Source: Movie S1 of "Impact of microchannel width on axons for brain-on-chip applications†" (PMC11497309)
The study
The authors grow primary embryonic (E18) rat cortical or thalamic neurons in transparent PDMS microstructures on poly-D-lysine-coated substrates, and test how channel width, channel number and very small tunnels affect axons.

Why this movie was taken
It is an overnight confocal time lapse of a low-density culture, on day 2 or 3 in vitro (day 2 if it is Movie S1), made to follow axon movement and growth cone shape. Cells are seeded in a hexagonal well that narrows to an area 50 µm wide and 2 µm high, leading to a row of thirteen tunnels, 600 nm high and of differing widths (about 0.1-1 µm), each continuing into a microchannel. Red is a fluorescent protein delivered by AAV, presumably mRuby3 (eGFP was also used); grey is brightfield. Whether these neurons are cortical or thalamic is not stated. Single panel; printed clock 0 to 607 min, 60 frames, about 10 min apart. Scale bar 100 µm.

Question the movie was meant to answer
How do axons and their growth cones move and change shape over time in the well and around the submicron tunnels?

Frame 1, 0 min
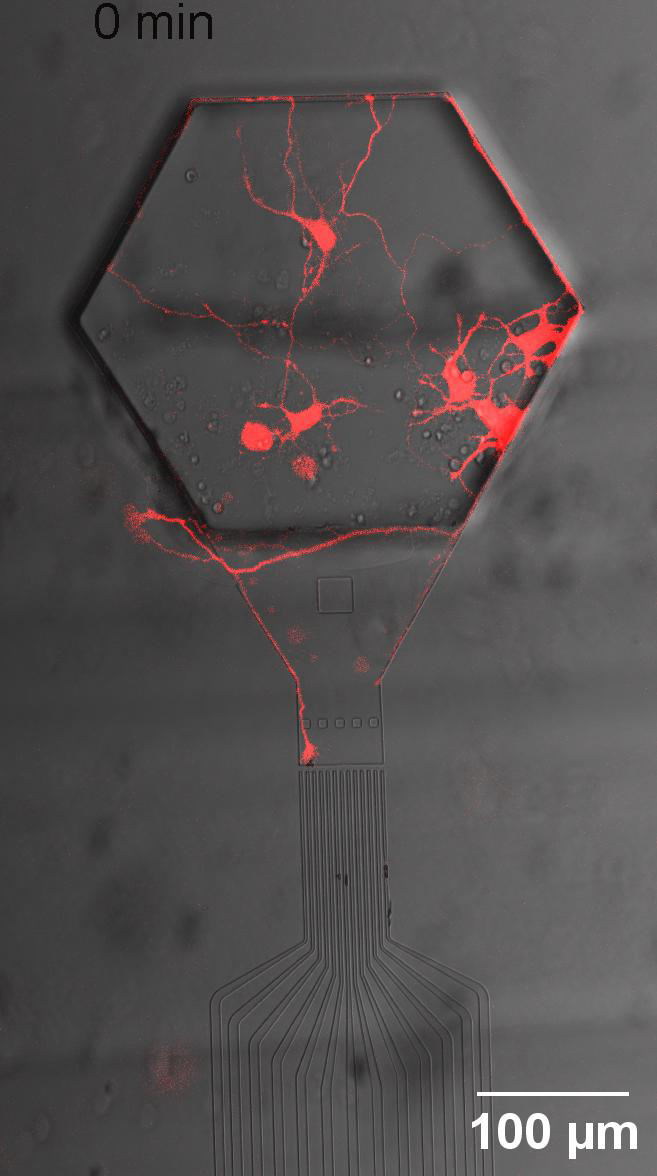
These are embryonic rat neurons two to three days after plating, the stage at which each cell normally commits one neurite to become the axon and keeps the others as shorter, future dendrites. At the axon tip, the growth cone probes its surroundings with actin-driven filopodia and lamellipodia. Where these grip the poly-D-lysine, microtubules advance behind them and the axon lengthens; where grip fails, it stalls or retracts. The fluorescent protein, presumably mRuby3, fills the cytoplasm of transduced neurons, so unlabelled cells and their neurites may go unseen.

Several somata in the well have already extended branched neurites, and a cluster has gathered at one corner against the wall. Neurites run along the PDMS edges, consistent with the known tendency of stiff, growing axons to follow walls. One axon has tracked the funnel wall through the 2 µm high area, too low for a soma to enter easily, and ends in a swollen growth cone just short of the tunnels. Labelled signal also traces the opposite funnel wall, down to the start of the narrow area. No labelled axon is visible in the microchannels. One process spreads beyond the well outline, probably on top of the PDMS.

The test is whether growth cones can deform enough to enter submicron openings, or will turn back.

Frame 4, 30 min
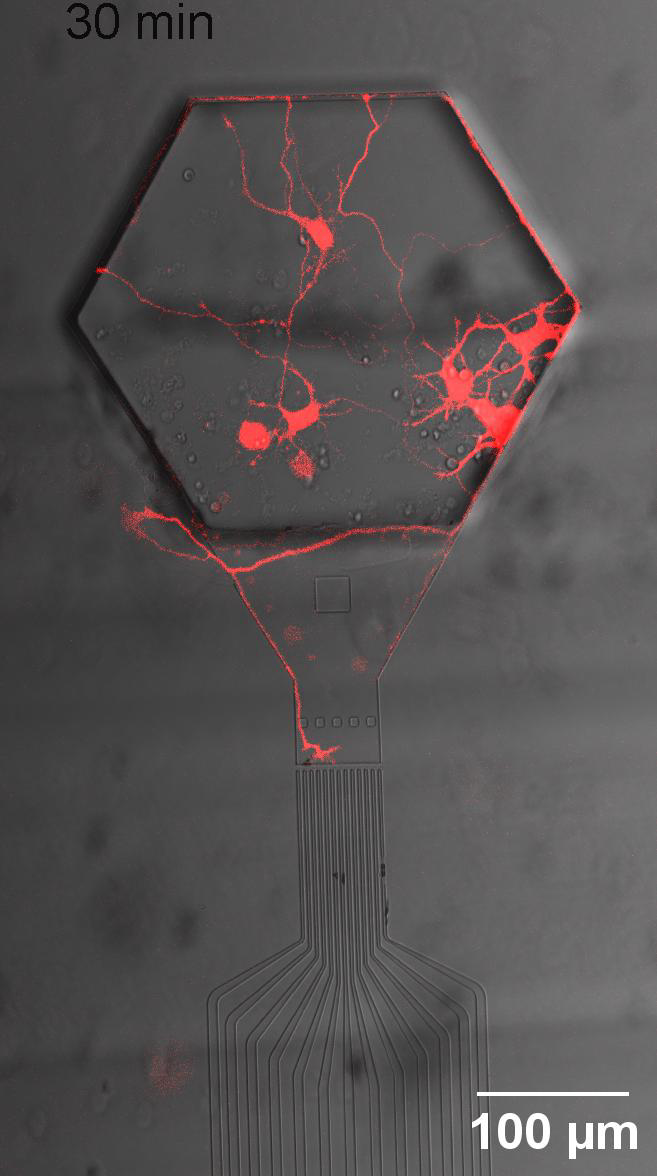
The axon nearest the tunnels has met the end wall and turned along it instead of entering. Its compact growth cone opens into branched, finger-like protrusions by 10 min and reaches about 20 µm sideways by 30 min, past several tunnel mouths, with no labelled process beyond them. Actin-rich protrusions are probably sampling the wall and the 600 nm openings, and the broad cone may find more grip along the wall than in a slot that would require it to flatten and narrow. A very thin filopodium in a tunnel could hold too little fluorescent protein to detect.

Elsewhere, the lower neuron in the well sends a thin neurite roughly 20-25 µm toward the corner cluster; its tip now lies close to the cluster's processes, though contact cannot be resolved. The upper neuron's growth cone also creeps toward the well wall, and another neurite's tip brightens at the wall by 30 min, perhaps as cytoplasm gathers where it has met the edge. The somata stay put.

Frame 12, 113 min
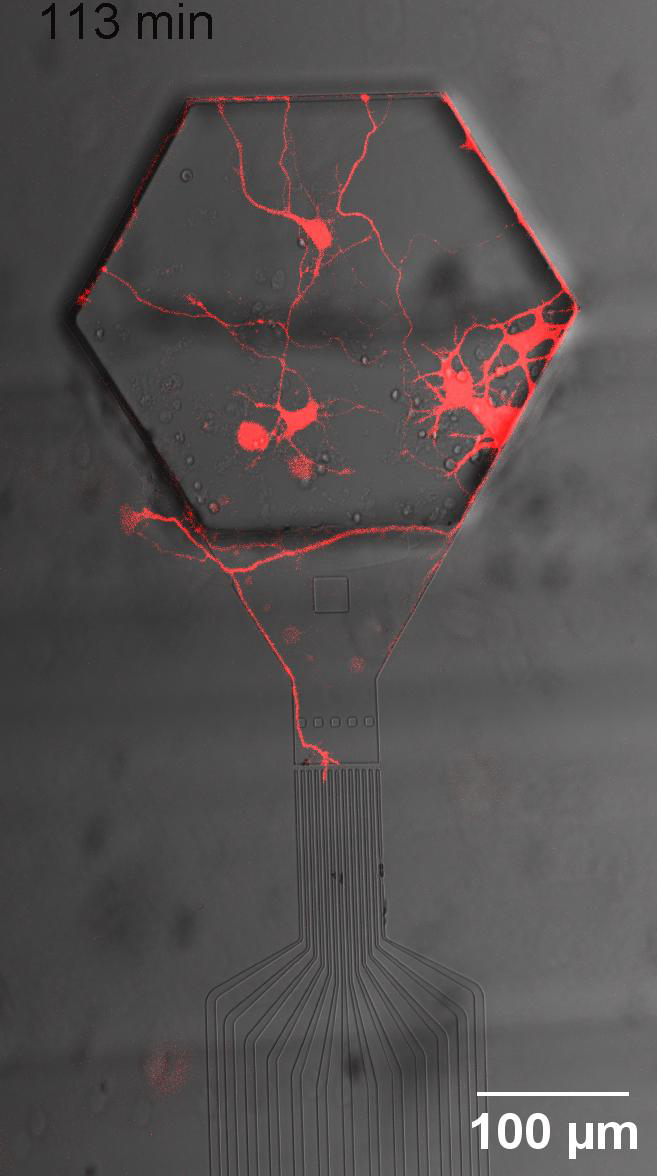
The leading axon now gets a labelled process through one of the submicron openings. Its growth cone first loses side branches and becomes compact, yet keeps sliding along the end wall, reaching farthest, about 30 µm from the side wall, as a compact cone at 82 min. It then draws back several µm and presses against the end wall. Between 103 and 113 min a thin branch appears about 13 µm past the wall, inside a microchannel the cone had already passed over, while a side branch stays outside. Earlier sampling along the wall was therefore not rejection. Probably an actin-rich filopodium slipped into the slot and gripped beyond it, and enough cytoplasm followed to be detected; whether microtubules have entered cannot be seen.

In the well, the neurite reaching the left wall turns and follows it about 20 µm toward the corner, and the upper neuron's growth cone reaches the top wall. The lower neuron's link toward the cluster was not stable: it shortens to a blunt tip by 61 min, then thinly re-extends, still short of the cluster. A descending process of that neuron has meanwhile reached the speckled cell below it, and a bright tip, probably the same process, emerges on the far side and lengthens. Somata remain anchored.

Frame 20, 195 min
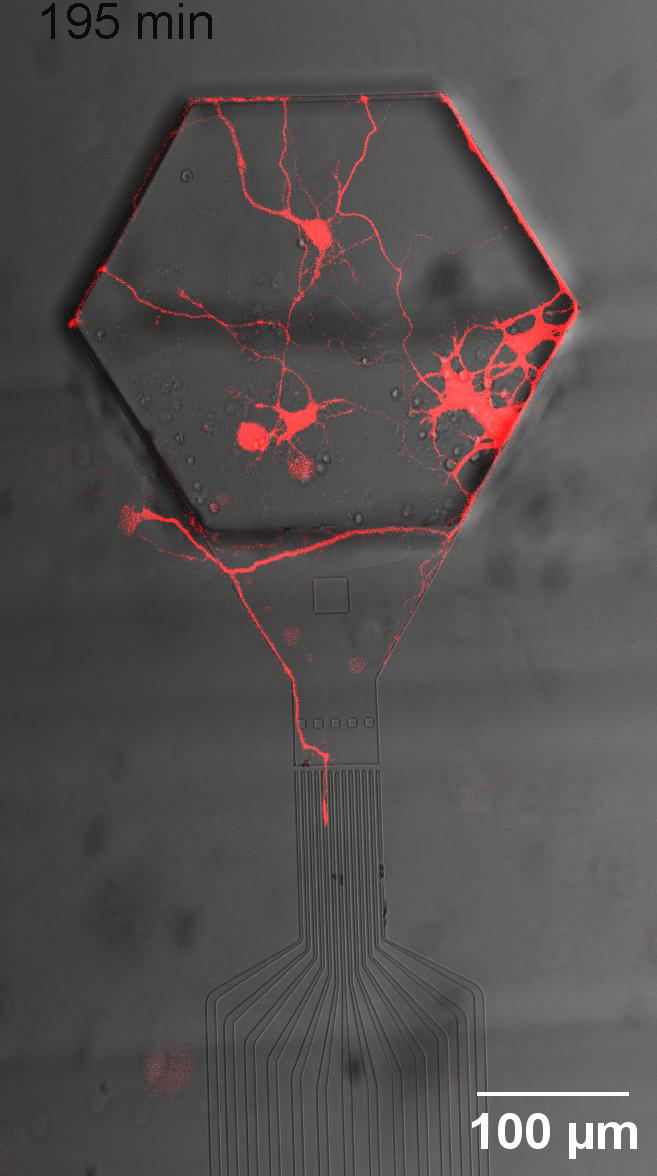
The leading axon turns a tentative probe into growth down a microchannel. The first process through the submicron tunnel did not hold: by 123 min it is no longer detectable and the growth cone is spread along the wall again. A faint process re-enters by 133 min and then advances in fits, to roughly 25 µm past the wall by 144 min and 32 µm by 154 min, back to just over 20 µm by 164-175 min, and about 40 µm by 195 min. The axon outside has meanwhile lost most of its side branches, leaving one continuous shaft into the slot. Such cycles fit actin protrusion competing with contractile pull. The brighter, sustained shaft makes microtubule entry likely, though the label cannot show it. In the channel, the cone takes a narrow, spear-like form, with no room to fan out.

In the well, the tip beyond the speckled cell retracts by 144 min, while the left-wall neurite reaches the corner and stays there with a bright tip. Exploration is being pruned where it probably lacks stable grip.

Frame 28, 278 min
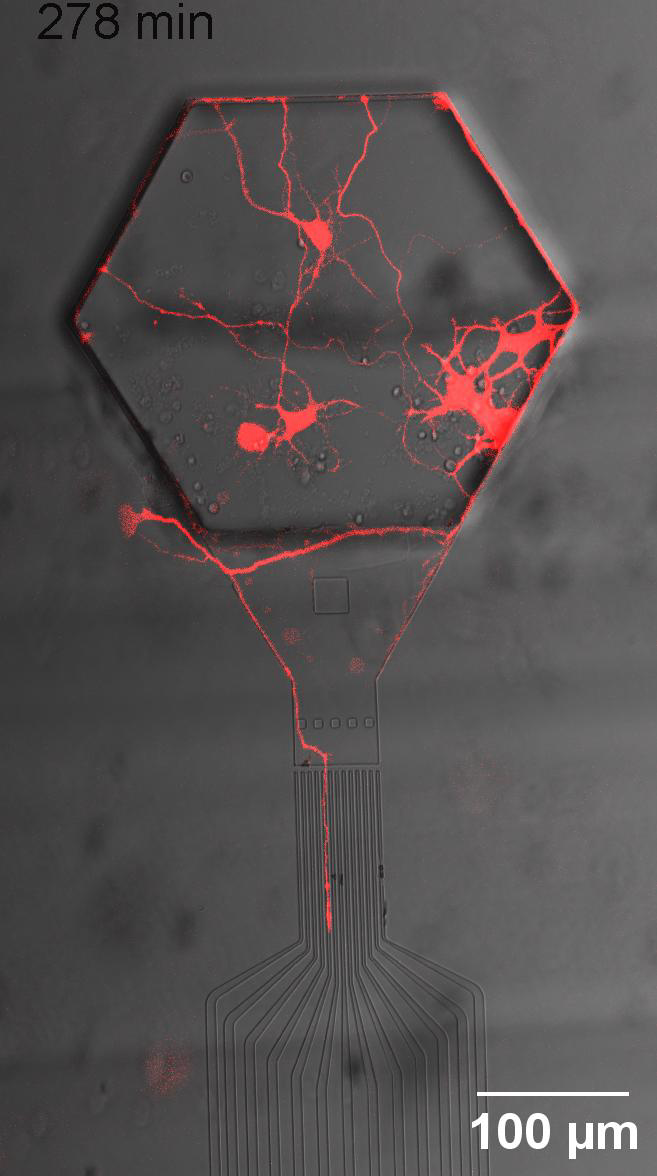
The leading axon has switched from fitful probing to sustained outgrowth: its tip goes from about 40 to just over 110 µm past the wall, roughly 50 µm/h. That is brisk: cortical axons in rat slice cultures averaged about 30 µm/h, 47 at most (PMC3871609). It advances with one pause, at 216-226 min, and no detectable retraction, and nears the bend where the channels fan out. The narrow channel probably helps by removing sideways choices, so protrusion, adhesion and microtubule advance all align. The bright, slender cone trails a thinner shaft continuous through the tunnel, so the submicron opening is not starving the tip; cargo is presumably passing through it.

On the opposite funnel wall, a second growth cone reaches the start of the narrow area by 206 min, sends protrusions 10-15 µm into it by 236 min, then withdraws up the wall by 267 min, so entry to the low area is also provisional. In the well, the upper neuron extends a thin process about 20 µm farther. The speckled cell loses its label between 216 and 236 min while a rounded body stays in place, so leakage through a failing membrane is likelier than detachment. The lower neuron's neurite then regrows past that spot.

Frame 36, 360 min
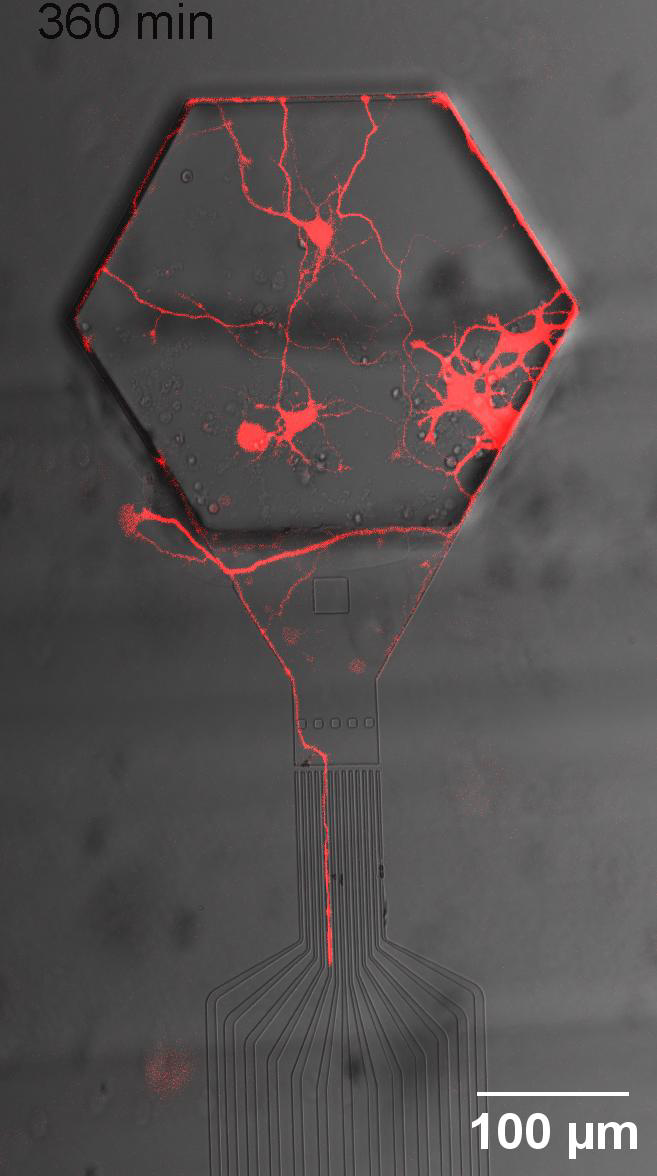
The leading axon shifts from rapid outgrowth to a slower, stop-and-go advance. It still reaches about 123 µm past the wall by 298-309 min, but then slips back about 8 µm at 319 min and again at 339 min, regaining ground each time to reach about 134 µm by 360 min, near the bend. Net gain is only about 16 µm/h, a third of its earlier pace. These are its first setbacks since the sustained run began, and they occur while the channel is still straight, so turning is not the whole cause; weaker grip or membrane and cytoskeletal supply are possible. The swollen cone blends into a more even shaft, as if cytoplasm is filling in behind it.

The thick axon crossing the top of the funnel gives off a thin process. Its bright tip is beside the square post by 298 min, meets the left funnel wall, where the first axon runs, by 350 min, and has drawn slightly back off it by 360 min. This is probably interstitial branching, though a follower axon leaving the bundle would look the same.

In the well, another tip climbs the lower-left wall away from the funnel, and the left neurite sprouts a short branch. The lower neuron's reach toward the cluster brightens around 298 min, then thins to a barely detectable trace, while the cluster pushes out blunt processes.

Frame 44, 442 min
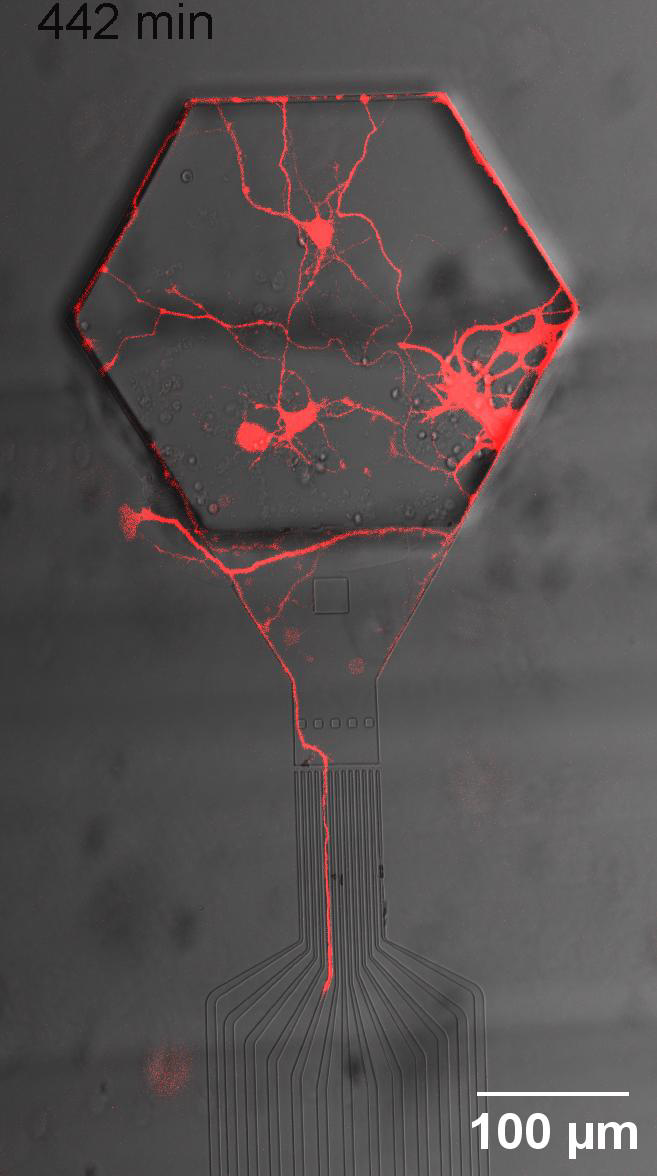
The leading axon now meets the bend in its microchannel and negotiates it by trial and error. Its tip edges to the bend by about 391 min, when a faint protrusion briefly pokes into the angled stretch, and stalls there until at least 412 min. By 432 min it has pushed into the angled stretch, roughly 170 µm past the wall, then drops back to about 153 µm by 442 min, leaving a hooked tip. Probably an exploratory protrusion turned the corner but lacked enough adhesion or microtubule support to hold, although its thinnest part may simply have become too dim to detect. The shaft and its passage through the submicron tunnel remain intact, so only the tip is being renegotiated.

In the well, the lower neuron's reach toward the cluster returns as a thicker, brighter process that overlaps the cluster's neurites; contact remains unproven. A separate lower process sends a thin thread out toward a fan-like tip of the cluster. One blunt cluster process elongates toward the upper neuron's descending neurite, while a lower one retracts. The left neurite's downward branch reaches the wall, and another branch forms nearby.

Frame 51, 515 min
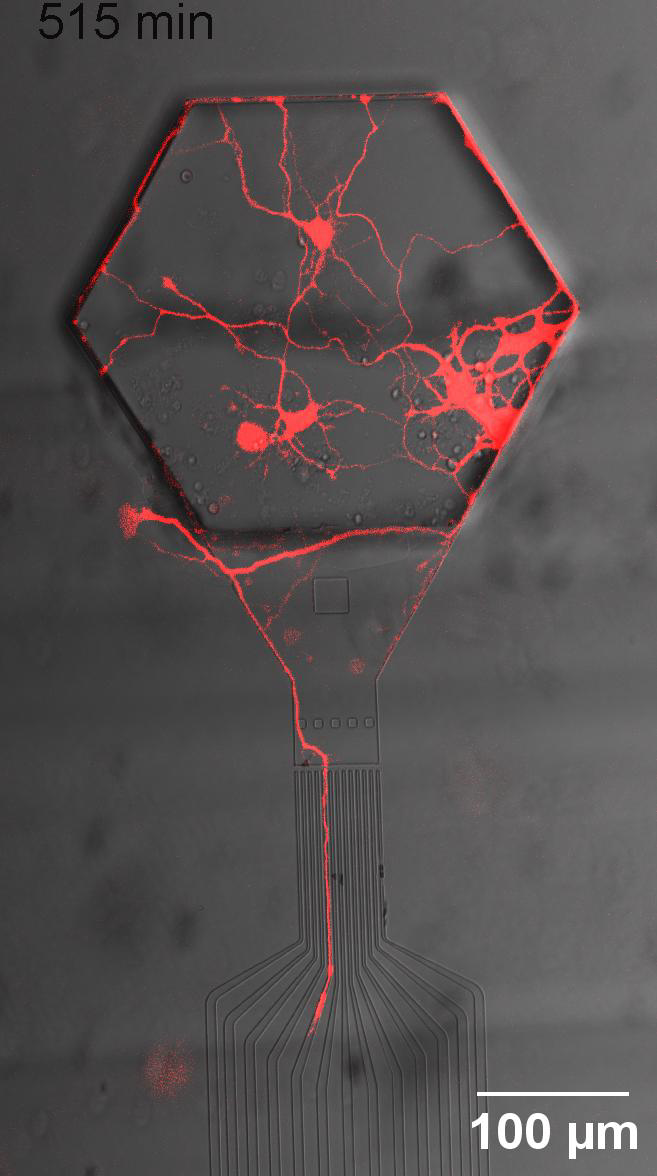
The leading axon now holds the corner it lost earlier, though still by repeated probing. Its tip pushes back into the angled stretch by 453 min, slips about 10 µm and hovers until about 504 min, then reaches roughly 180 µm past the wall by 515 min. Each setback now ends beyond the bend, and the angled segment stays bright, so adhesions and perhaps microtubules are probably stabilising the turn. The channel wall probably steers the cone by blocking straight growth.

In the well, the upper neuron's descending neurite is linked by a thin side process to the upper-right wall: a faint trace becomes continuous, with a bright tip near the wall by 494 min and contact by 504-515 min. The cluster's blunt process extends almost 20 µm, crossing that descending neurite and overlapping another. The lower neuron's thick reach toward the cluster thins again. Its lower process extends its thread until, by 473 min, it overlaps a neurite of the cluster whose fan-like tip had faced it; the thin link then stays to 515 min. Such overlaps are not evidence of synapses.

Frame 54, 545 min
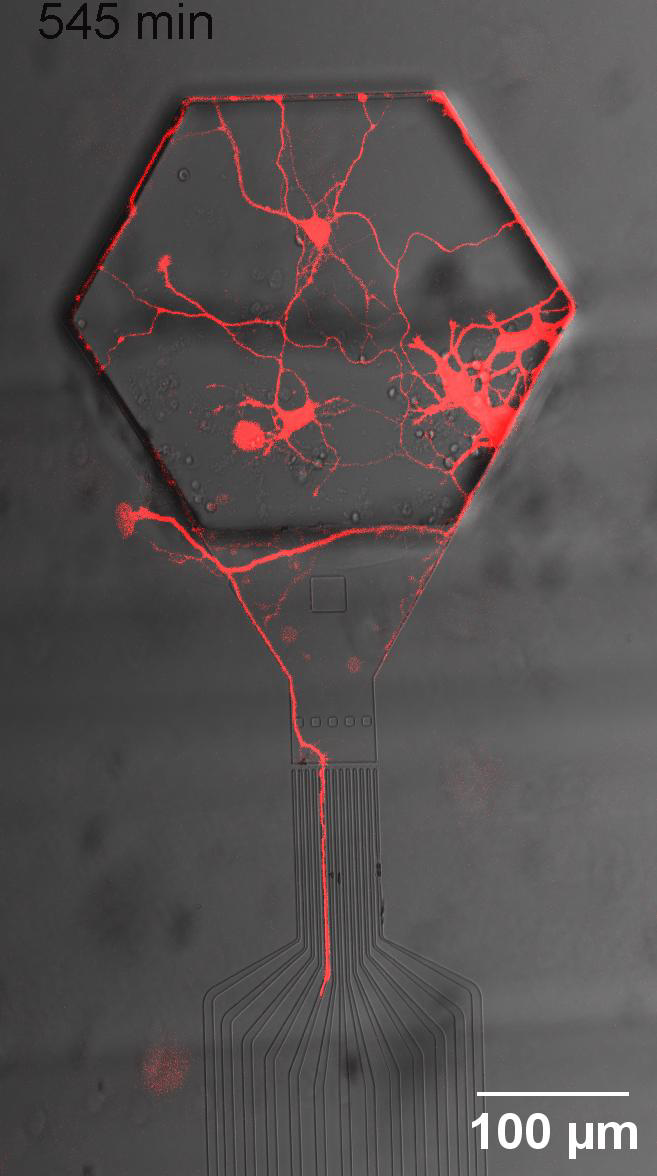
The leading axon gives back most of what it had gained beyond the bend. Its tip keeps its place until 525 min, then drops roughly 25 µm by 535 min and stays there at 545 min, about 155 µm past the wall and just inside the angled stretch. This weakens my earlier reading that the segment was being stabilised: microtubules were probably not yet firmly established near the tip, so contractile pull outran adhesion. The shaft through the submicron tunnel and straight channel stays continuous, which argues against wholesale axon withdrawal.

Other tips respond independently. The left neurite's free tip swells into a fan-like growth cone and advances about 15 µm. The lower neuron extends slender processes away from the cluster. The cluster's blunt process pulls back off the upper neuron's descending neurite, so that crossing did not hold, while neighbouring cluster processes push upward with flared tips. The side process to the upper-right wall persists and looks thicker, suggesting consolidation.

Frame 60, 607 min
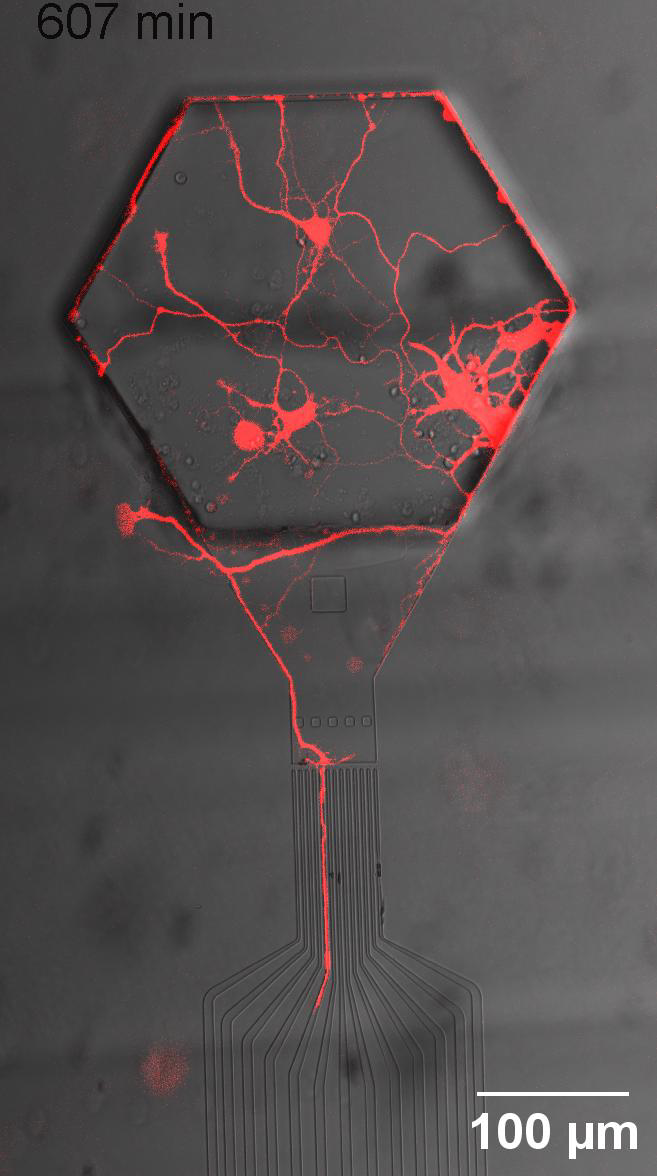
The leading axon keeps renegotiating the bend while sprouting again at the tunnel mouth. Its tip regains about 15 µm by 566-576 min, slips back to about 155 µm past the wall by 587-597 min, then returns to roughly 163 µm at 607 min, so the turn remains provisional. Outside the submicron tunnel, a short protrusion appears briefly at 555 min; from 576 min others spread along the end wall, first toward the near corner and then also to the other side, about 18 µm out by 607 min. Passing the opening has therefore not silenced local protrusion there, presumably actin-driven. Probably this is early collateral branching, though a follower growth cone on the same path could look alike.

In the well, the left neurite's growth cone advances another 15 µm or so. The lower neuron sends a slender branch down to the well's bottom wall by 566 min, but it thins and loses its outer part by 607 min, while another process lengthens away from the cluster. That neuron's upper reach toward the cluster brightens again and its lower thread fades. The upper neuron's side process thins near the upper-right wall, weakening my inference of consolidation. Labelled neurites on that wall become beaded, perhaps from cytoplasm gathering locally or early stress.

